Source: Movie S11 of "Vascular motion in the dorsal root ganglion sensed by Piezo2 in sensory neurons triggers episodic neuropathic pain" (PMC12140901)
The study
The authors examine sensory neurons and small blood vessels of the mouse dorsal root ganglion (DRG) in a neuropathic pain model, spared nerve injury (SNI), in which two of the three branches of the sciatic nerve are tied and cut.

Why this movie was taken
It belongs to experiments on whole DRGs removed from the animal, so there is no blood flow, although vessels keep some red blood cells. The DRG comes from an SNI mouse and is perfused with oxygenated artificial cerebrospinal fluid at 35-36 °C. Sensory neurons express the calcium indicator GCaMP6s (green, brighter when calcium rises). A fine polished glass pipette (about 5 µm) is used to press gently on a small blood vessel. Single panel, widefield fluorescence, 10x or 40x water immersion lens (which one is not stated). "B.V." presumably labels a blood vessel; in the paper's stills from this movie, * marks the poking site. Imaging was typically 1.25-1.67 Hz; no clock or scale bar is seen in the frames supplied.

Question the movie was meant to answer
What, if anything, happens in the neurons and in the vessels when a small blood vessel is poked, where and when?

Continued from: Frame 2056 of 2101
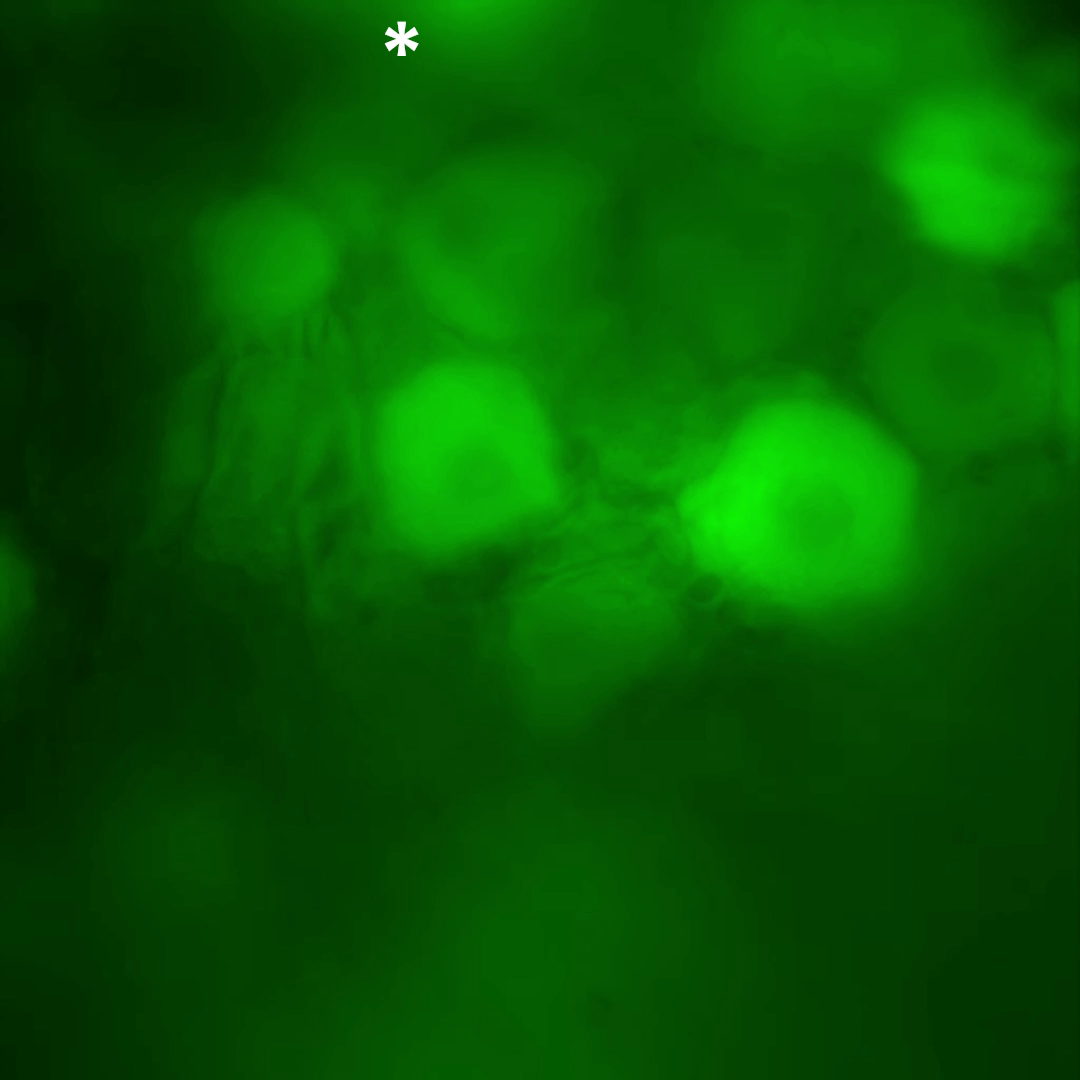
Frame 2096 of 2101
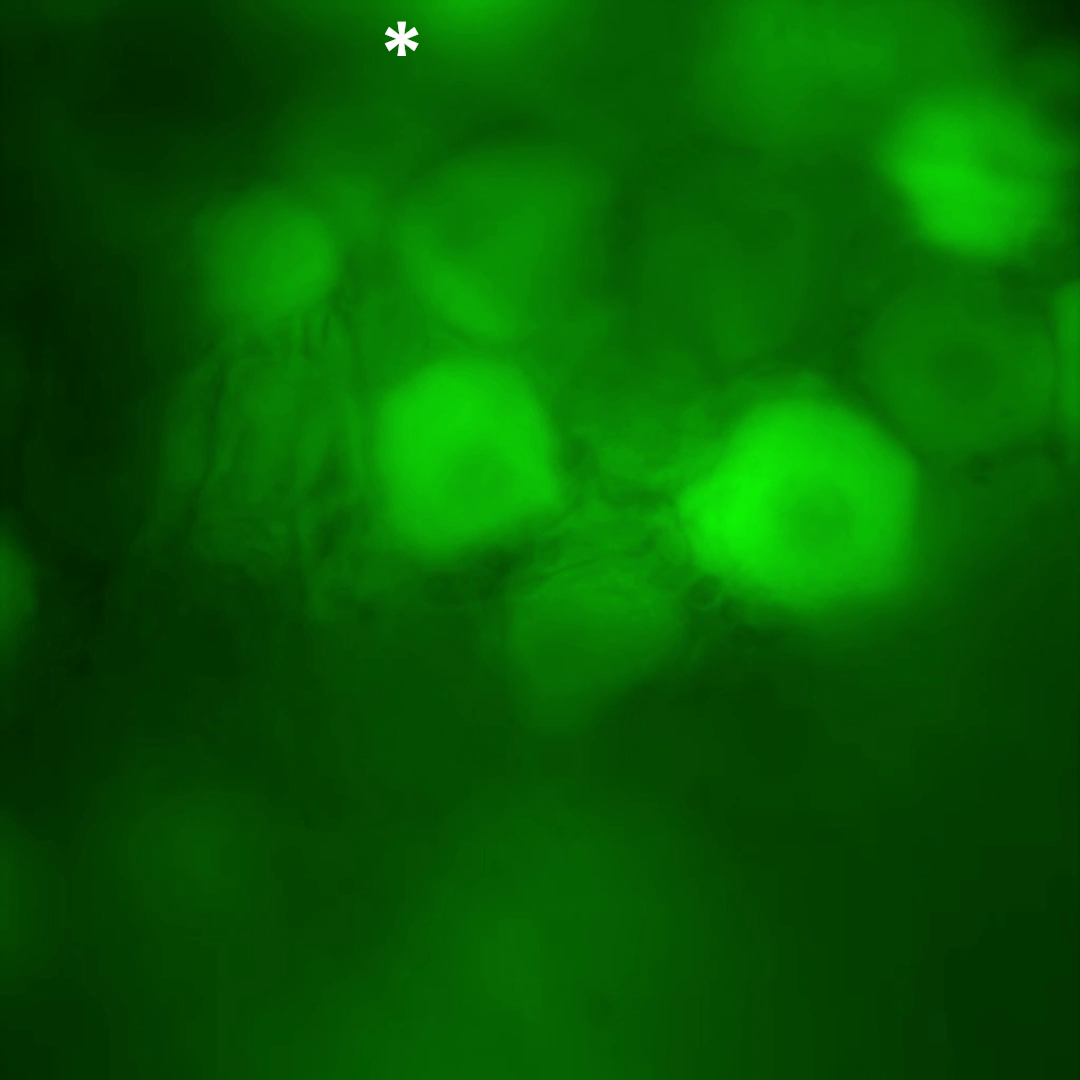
The in-focus neurons keep their calcium level almost unchanged, while one or two deep ones farthest from the asterisk may be gaining a little. GCaMP6s is steady in the brightest, paler and edge somata and stays raised in the neuron toward the asterisk, which fits continued low-rate spiking. The broad, out-of-focus soma whose signal had fallen by frame 2051 recovers slightly, and from about frame 2083 a very faint glow appears at the edge of the view on the same far side. Renewed spiking could do this, but both changes are weak, and scattered light or a depth shift could too.

Depth is changing slightly: the small dark loop against the brightest soma breaks into fine specks, so I would no longer read it as a capillary in cross-section. The fine curved lines stay in place, with no resolvable vessel constriction or pipette contact. Near the movie's end, staggered activity is therefore supported, but its link to the poke is not.

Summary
DRG sensory neuron somata sit among satellite glia and small vessels. Spikes open calcium channels, so GCaMP6s reports firing indirectly; calcium extrusion returns it to rest. Each recorded image is held for six frames, so the movie is about 350 images, roughly 3.5-4.7 min at the stated rates if none were dropped. Through about frame 221 the whole ganglion slid, then recoiled by more than half of its last abrupt slide, while changing depth; many apparent brightenings then were somata entering focus. Several shared steps, such as 277-286 and 505-549, lifted or dimmed even cell-poor tissue and were not calcium. Selective activity came in two spells. First, the blurred soma beside the edge cell rose from about 289, peaked near 377 and fell, while the paler soma followed from 329 and peaked near 433. Sustained gains came next in the brightest soma from 821 and the edge cell, notably 973-1037. Second, a deep source between the paler and brightest somata flashed at 1297, 1457, 1525, 1705, 1757 and 1849. A neuron toward the asterisk had a large transient at 1393-1541 and rose again from 1709. A soma beside the asterisk rose from about 1400, a broad deep one rose from 1821 and fell after 1969, and a dark soma near the paler one brightened to the end. Dark specks, probably retained red cells, marked likely vessels, but no wall could be measured.

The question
This movie answers the question partly for neurons and not at all for vessels. Neurons become active, most clearly after about frame 1273: compare frame 1396 with 1485 and 2096. Activity lies on the asterisk side, around the second B.V. label and in deep cells far from it, so it is regional and staggered rather than one synchronous burst. I cannot say that poking caused it. The study's companion isolated-ganglion recording shows the pipette as a bright cone and labelled vessels as bright tubes; neither is visible here. The slide and recoil at 197-221 might be a push and release, with the first neuron rising about 10 s later, but near and distant tissue moved alike. The second spell begins before the B.V. label returns at 1477 and without visible tissue movement at its first flash. The fixed asterisk gives a place but no time. Spontaneous firing after injury remains possible. I saw no constriction, but defocus could hide one.

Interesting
First, neighbouring neurons are recruited one after another over 1705-1881, about 18-24 s if no images were dropped. A diffusing signal, satellite-glial ATP release (activating P2X7 receptors, probably on satellite glia, excites DRG neurons in other work [PMC9330736]) or chance could explain this. Confidence is high for activity, low for spread. Repeated, time-stamped pokes with volumetric imaging, tetrodotoxin and gap-junction or ATP-receptor blockers would help.

Second, time courses differ: the gap source flashes for several seconds at a time, the neuron toward the asterisk for 15-20 s, and others stay raised. Cells may differ in firing pattern or calcium clearance after injury. Confidence is moderate, because several sources are out of focus. Simultaneous electrical recording and a calcium-insensitive reference fluorophore would test it, with injured and spared neurons labelled.

Third, fine dark lines cross the repeatedly flashing gap beside the second B.V. label, and similar lines cross the patch beside the paler soma. They could be vessel wall, fibres or connective tissue lit from behind. If vessel, an active neuron lies directly behind it. Confidence is low. An endothelial dye and mural-cell reporter, imaged before and during contact, would identify them.

